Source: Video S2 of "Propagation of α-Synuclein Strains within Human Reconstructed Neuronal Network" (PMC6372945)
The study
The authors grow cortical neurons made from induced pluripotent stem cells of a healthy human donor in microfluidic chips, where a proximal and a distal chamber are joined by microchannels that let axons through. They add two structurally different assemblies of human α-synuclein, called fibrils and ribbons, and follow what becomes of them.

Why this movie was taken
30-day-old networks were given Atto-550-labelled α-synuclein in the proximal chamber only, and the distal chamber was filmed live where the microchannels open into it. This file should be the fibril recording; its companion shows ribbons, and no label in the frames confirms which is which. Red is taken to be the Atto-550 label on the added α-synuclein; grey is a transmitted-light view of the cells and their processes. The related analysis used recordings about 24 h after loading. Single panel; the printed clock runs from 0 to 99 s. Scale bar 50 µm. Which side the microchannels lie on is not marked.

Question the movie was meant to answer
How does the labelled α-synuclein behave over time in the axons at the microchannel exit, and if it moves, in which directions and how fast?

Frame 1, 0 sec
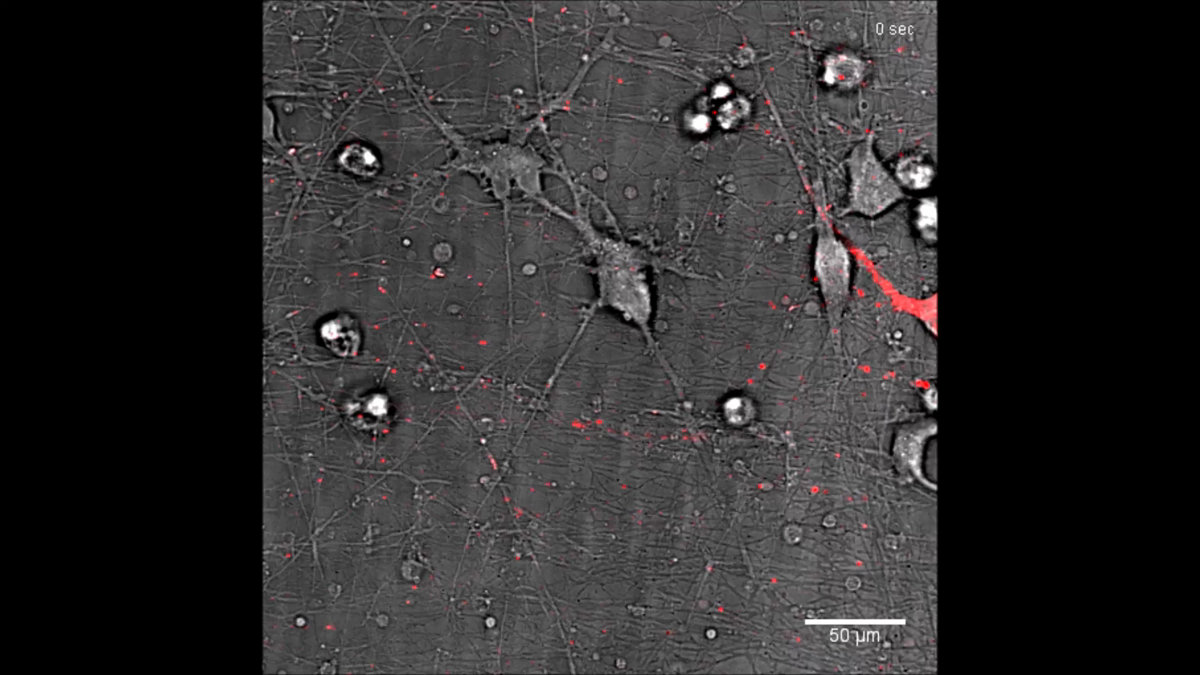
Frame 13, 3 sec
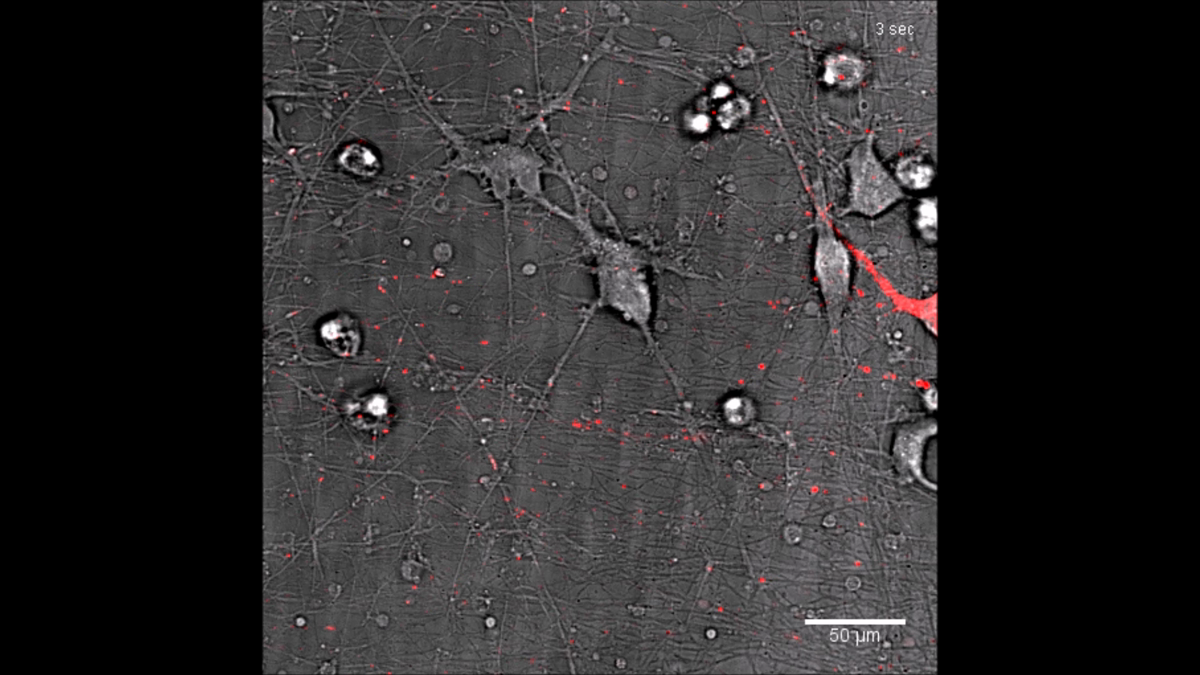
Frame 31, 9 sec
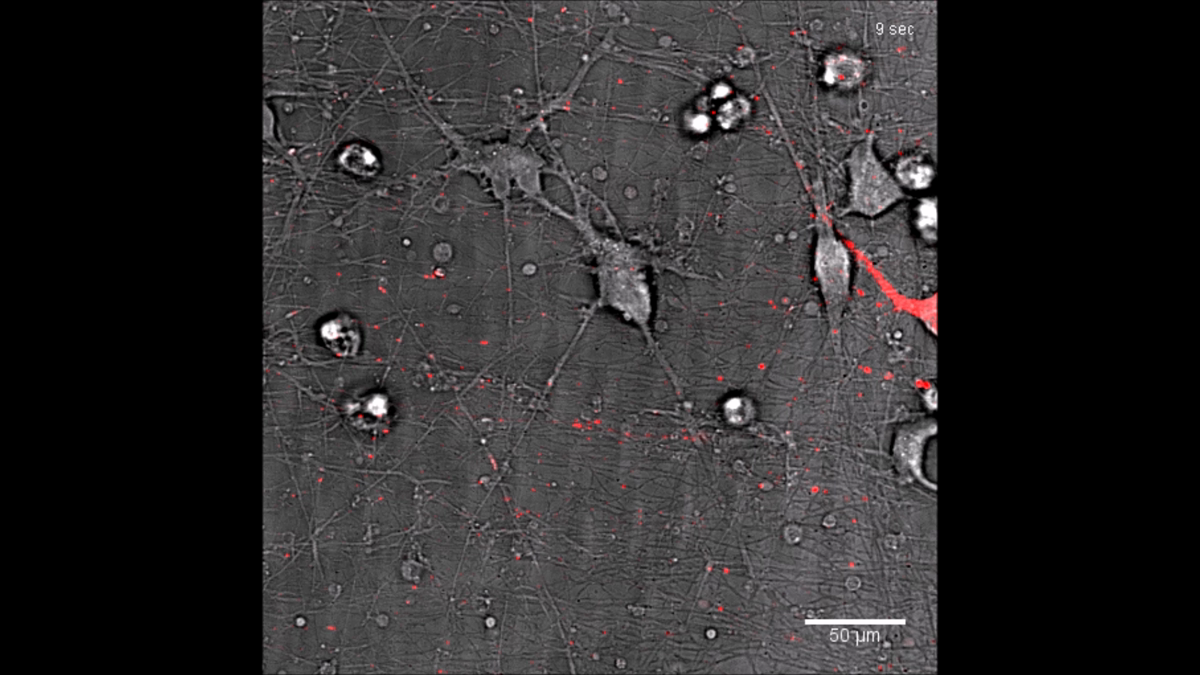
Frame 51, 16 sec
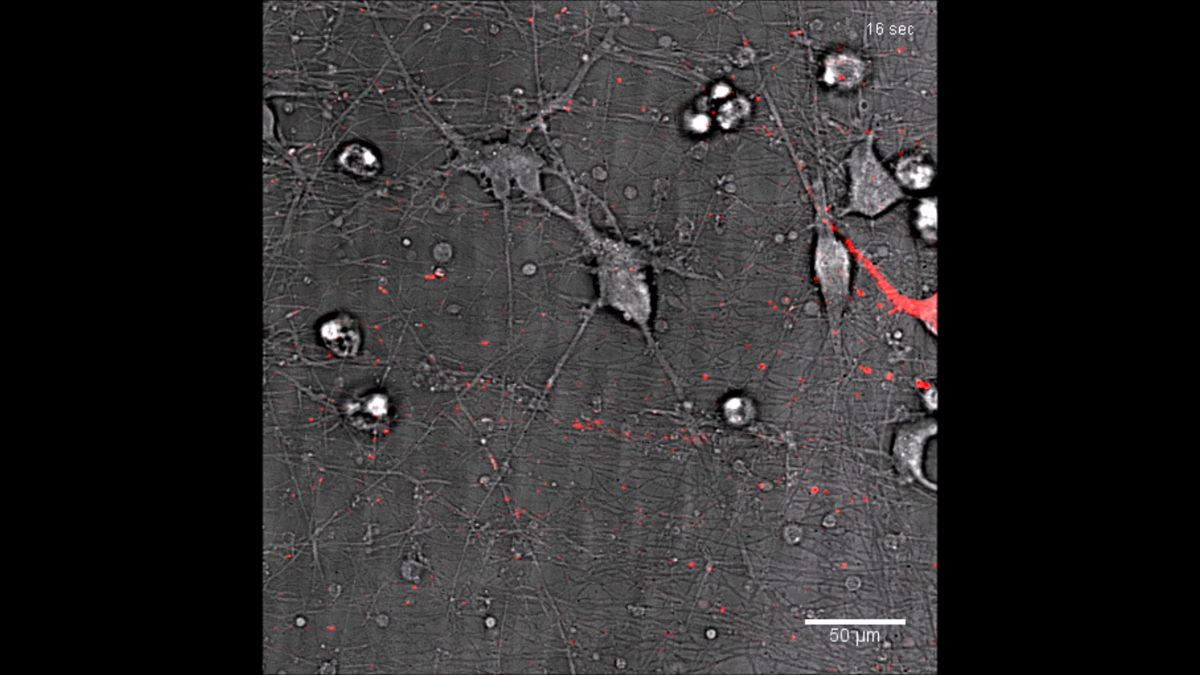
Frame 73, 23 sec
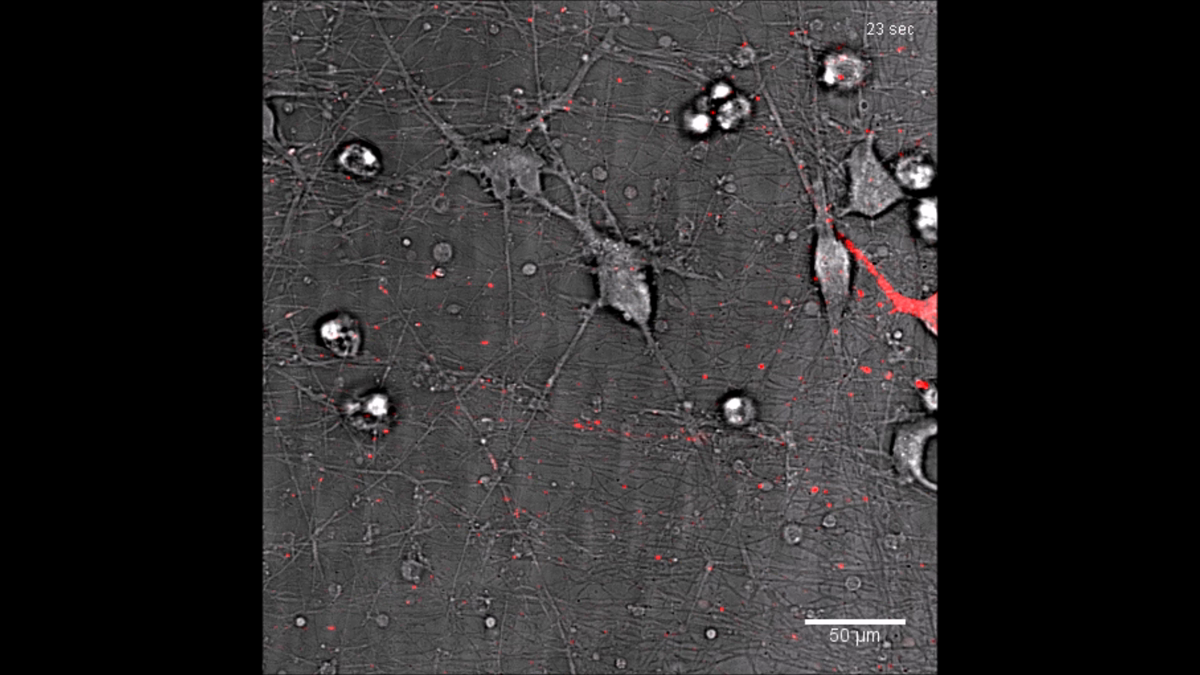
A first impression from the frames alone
Direction and speed are coupled: slow, pausing α-synuclein cargo leads away from the spindle neuron's side, while most fast cargo runs toward it. Seen: cargo leading away from the spindle neuron's side mostly moves at 1–3 µm/s with pauses, whereas many opposite runs hold 5–9 µm/s over tens of micrometres. In the earlier tracking, about 38% of moving time toward that side exceeded 3.5 µm/s, against 7% the other way. Known: dynein cargo in human neurons is reported at 0.3–5.0 µm/s (PMC10896695) and APP carriers at 2–10 µm/s (PMC5406469). Inference: the assemblies may sit in at least two carrier classes sorted by direction, such as a fast, light carrier and a slower endolysosome. Retrograde endolysosomal transport alone would not predict a fast class at the top of the known range. If the fast direction is anterograde, internalised aggregate may have entered a secretory-like or recycling carrier, which would matter for release and spread.

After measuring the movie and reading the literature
Outbound α-synuclein runs fast, inbound runs slowly
In human nerve fibres, fluorescent α-synuclein clumps travelling one way often glide fast and evenly while those travelling the other way mostly creep, which the source paper already reports as fast outward and slow return transport, though the movie's scale bar gives speeds about twice those the paper plots.

Mechanism first: nothing in these movies identifies motors, organelles or axon polarity, and the microchannel side is unmarked. What can be seen is how labelled α-synuclein moves.

It moves in two styles, and their mix depends on direction. At the printed scale, 42 of 66 rightward runs, toward the spindle neuron, exceed 3.5 µm/s against 8 of 84 leftward runs. Masking the bright process leaves 42 of 63 against 7 of 80, with no accepted horizontal runs in shuffled frames; time reversal swaps the sides. A correlation that links nothing agrees, though its 4.6 µm/s bin is equal. The ribbon movie repeats it, 61 of 85 against 25 of 72. So the observation is confirmed, with a limit: outbound cargo is mixed, about 40% of it slow here, and fast leftward runs are common in the ribbon movie.

The simplest reading is ordinary: kinesin-driven outbound carriers and dynein-driven returning endolysosome-like carriers. This is inference, helped by figures that draw the distal chamber on the right. The paper reports the asymmetry, 2.6-2.7 outbound and 1.2-1.3 µm/s return for both assemblies, plots it, and shows both kinds of trace in one kymograph. The finding is therefore in the source paper.

The first reader argued that the fast speeds reach the top of the known range. That depends on the scale bar. The fast outbound median is 7.7 µm/s, and 93% of those runs exceed about 4.4, the highest plotted value. Pauses cannot explain the gap, since fast runs are even. Halving brings the median to 3.9, although 10-18% of halved runs remain above 4.4. Travel lengths crowd near half the nominal field, with a few longer ones, and cell bodies look large by the movie bar, judged by eye. A twofold conflict is likely, not proved: I could not match the published kymograph to either movie. The direction contrast survives any scale.

Two carriers? Outbound speeds have two modes in both movies, but leftward runs in the ribbon movie do too, and brightness sorts them in opposite ways in the two movies. Sorting into a light and a heavy carrier is not supported. Some slow-left runs share paths with fast-right ones, 8 of 76 and 10 of 47, above shifted controls, but bundles are unresolved.

Nearby work: a later human study finds the same slow return but almost no outbound traffic; mouse work places returning fibrils partly in Rab7/Lamp1 compartments; two outbound speeds are known for dynein machinery. Low interest, apart from the scale warning.

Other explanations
1. Mislinked puncta or biased sampling: tested and excluded as the main cause by mask, shuffle, time reversal and linking-free correlation; <3%.
2. Flow or sample drift: opposite motion coexists along curved neurites; <2%. The grey drift test is uninformative.
3. Microchannels on the right, so fast is retrograde: contradicts Fig. 2C and the drawn layout, but not excluded by the movie; about 8%.
4. Different axon populations rather than direction within an axon: 8 of 76 slow-left runs lie on fast-right paths v 0-3 in shifted controls (main), 10 of 47 v 0-3 (mmc2); but in mmc2 5 also lie on fast-left paths, and bundles are unresolved. So shared paths are shown for a minority only; about 15% as a main cause.
5. Light versus heavy cargo: not supported. In main, rightward fast runs are dimmer than slow (475 v 626); in mmc2 they are brighter (1347 v 870).
6. Movie bar right and carriers truly 7-9 µm/s: about 30%. If so it exceeds dynein's 0.3-5.0 µm/s range but lies within the 2-10 µm/s cited for APP carriers.

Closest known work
Nearest: PMC6372945 (source, opened): same asymmetry, same preparation, both strains. Left over: the scale conflict and a description of two speed modes among outbound runs.
PMC12009960 (opened at passages): fibrils in human dopaminergic axons, retrograde 1.11 µm/s; anterograde absent or very rare, so only the slow arm matches.
PMC4789229 (opened at passages): mouse cortical axons, transport both ways, retrograde fibrils partly in Rab7/Lamp1 compartments, anterograde ones secreted; bulk kinetics, no puncta speeds seen.
PMC10896695 (opened at passages): human iNeurons, retrograde dynein 0.3-5.0 µm/s, mean 1.76; outbound dynein/LIS1 about 3.5 v dynactin/NDEL1 1.5-1.8 µm/s, so two outbound speed classes are known for other cargo.
PMC5406469 (opened at passages): APP carriers mostly >2 anterograde and 1-2 retrograde; 2-10 µm/s is a cited range.
PMC9718525 (search listing only): axonal organelle speeds in vivo.

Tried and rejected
Matching Fig. 2B to a movie track to settle the scale: no secure match. Ultra-fast (>13 µm/s) runs: mostly chance links at the bright red process. Brightness as a marker of carrier class: opposite sign in the two movies. Separate pass for very slow cargo: too few runs, no direction difference.

